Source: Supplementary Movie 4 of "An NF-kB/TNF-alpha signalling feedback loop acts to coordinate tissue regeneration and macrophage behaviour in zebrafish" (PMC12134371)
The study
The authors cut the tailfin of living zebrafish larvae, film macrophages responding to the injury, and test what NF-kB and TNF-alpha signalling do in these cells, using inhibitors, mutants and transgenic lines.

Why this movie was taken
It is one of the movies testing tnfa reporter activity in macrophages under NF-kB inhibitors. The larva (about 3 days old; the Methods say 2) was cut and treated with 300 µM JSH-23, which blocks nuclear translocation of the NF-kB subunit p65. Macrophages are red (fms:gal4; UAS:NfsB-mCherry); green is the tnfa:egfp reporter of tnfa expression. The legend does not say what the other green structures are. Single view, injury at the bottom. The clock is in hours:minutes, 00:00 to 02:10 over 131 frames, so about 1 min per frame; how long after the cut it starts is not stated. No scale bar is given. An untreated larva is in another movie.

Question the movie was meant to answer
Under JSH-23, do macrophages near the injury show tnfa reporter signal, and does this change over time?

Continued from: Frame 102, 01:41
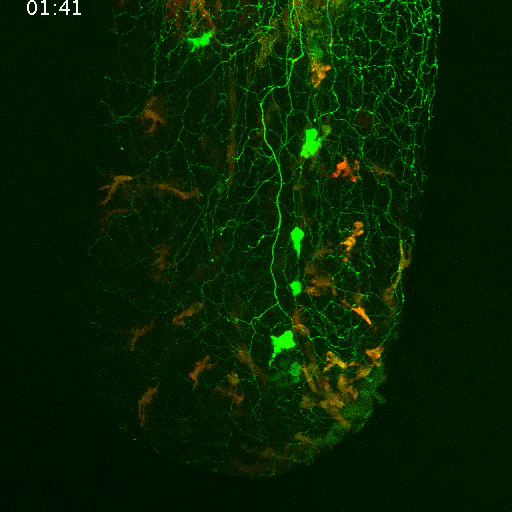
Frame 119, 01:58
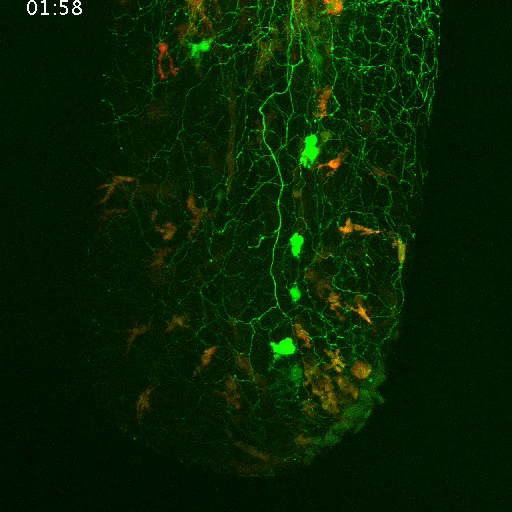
Under JSH-23, the macrophage parked against the ragged tissue rounds up again: still lobed at 01:50, it is a smooth ball by about 01:54 and keeps that shape to 01:58. Its cortex has probably contracted all round, as happens with a bulky phagocytic load, before division or in early death; nothing here separates these, but another wound macrophage stayed round for about eight minutes earlier and then spread again, so rounding need not mean death. Its mixed tint resembles its neighbours', so it is not evidence of tnfa induction.

Elsewhere, patrolling continues. The deeply mCherry macrophage that passed the trunkward pair turns back and reaches that pair's distal end, still without clear eGFP, while the yellower one on the trunk side resumes its approach. On the opposite flank, two macrophages move distally and draw close together. Deeply mCherry newcomers appear near the trunk, possibly one cell that retreats and re-enters.

The faint yellowish cell shortens at the lateral margin, and a macrophage stretches toward it. Its tint persists without clear brightening. Nearly two hours in, the wound group's mCherry has faded while its eGFP signal has not risen, so its yellower look fits bleaching, and the lack of reporter rise is compatible with p65 inhibition.

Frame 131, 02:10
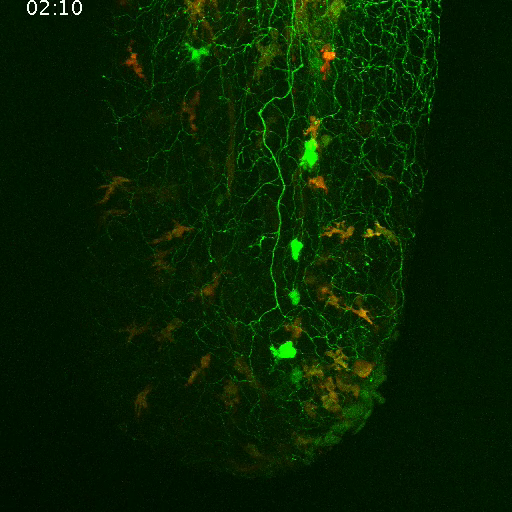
Two hours in, recruitment and patrolling under JSH-23 continue with no visible tnfa switch-on. A deeply mCherry macrophage enters beside the midline from 02:00, and a dimmer one descends the opposite flank. At the trunkward mCherry-negative pair, one macrophage leaves the distal end and returns by 02:06, while the yellower one spreads arms, compacts and touches the trunkward side by 02:10, appearing brighter only at the overlap.

The faint yellowish cell leaves the lateral margin around 02:04 and crawls inward to its neighbour, keeping its tint. This further argues against overlying axons, but it was tinted when it arrived, so it does not show induction here.

The rounded wound-side macrophage persists, slightly flattened, without dividing or fragmenting; division now seems less likely, though phagocytic load or early death remain possible. Wound-side cells stay yellower than newcomers mainly because their mCherry has fallen to well under half while their eGFP has not increased. In the untreated larva's movie, the wound-side macrophage area where eGFP exceeds mCherry rises from about 5% in the first hour to over a third by two hours; here it stays below a tenth. The comparison supports p65 inhibition, but rests on one larva each, with unmatched start times.

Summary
In a wounded larval tail, macrophages migrate by crawling, probably actin-driven, which can act within minutes. tnfa induction is slower: p65 must enter the nucleus, and eGFP must then be made and mature. Under JSH-23, the motile programme kept working. Macrophages beside the ragged tissue packed into a chain by 00:17, spread into a sheet by 00:21 and separated by 00:25. Newcomers kept arriving from the trunk until 02:10, but cells also left the wound (00:33) and turned back (00:41), so exploration accompanied recruitment. Contacts with bright mCherry-negative midline cells gave double signal only during overlap. One macrophage near the cut rounded up at 00:53 and spread again by 01:03; another rounded at about 01:54 and stayed round. mCherry faded to about a sixth in a stationary cell, so bleaching explains much of the yellow shift at the wound, where eGFP did not rise. The bright distal midline cell carried its own mCherry, which faded in step with that cell, so it is probably a reporter-positive macrophage that crept distally.

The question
Largely answered for this larva: wound-side macrophages show little tnfa reporter and no rise over two hours. Their eGFP above background was flat or slightly falling, and the area where it exceeded mCherry stayed at 3 to 9%. In the untreated movie the same measure rose from about 5% in the first hour to 36% by 02:08, with steady mCherry, so a response of that size would have been visible. In the BMS-345541 movie, wound-side macrophages also gather without obvious eGFP. Possible positives are the distal midline cell, bright at 00:00; the macrophage that left the lateral margin by 01:07 with its mixed tint; and the faintly tinted motile cell seen from about 01:05. None shows clear induction here, and weak reporter cannot be excluded. The result supports p65 inhibition, but it is one larva per condition and the time since cutting is unstated; in another tnfa reporter line, macrophages began expressing eGFP from 3 hours after amputation (PMC4521581).

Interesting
The mCherry-negative midline cells reshape and shift distally in order from 00:00 to 02:10. One trunkward cell moves about four to five cell diameters, while nearby axons shift about one, so tissue displacement explains only part and slow migration is likely. They could be autofluorescent xanthophores (seen in the eGFP channel in PMC4521581), other leukocytes or macrophages with silenced UAS; similar midline cells appear in the untreated larva, so the drug need not cause them. I am fairly sure of the movement, not of identity. Non-transgenic siblings and mpeg1 or pigment-cell markers would test this.

The axon-like network loses most of its visible fibres distally but only about a third on the trunk side by 02:10. This could be injury-induced degeneration, or bleaching and focus change. Confidence is low to moderate; a separate axonal marker imaged in z-stacks, with sparsely imaged and uncut controls, would help.

The two rounding episodes may reflect a phagocytic load; the first cell recovered, which argues against death there, while the second is unresolved. The rounding is clear, its cause unknown. Labelled debris, a phagosome marker and annexin V, compared with vehicle-treated larvae, could separate these and reveal any drug toxicity.

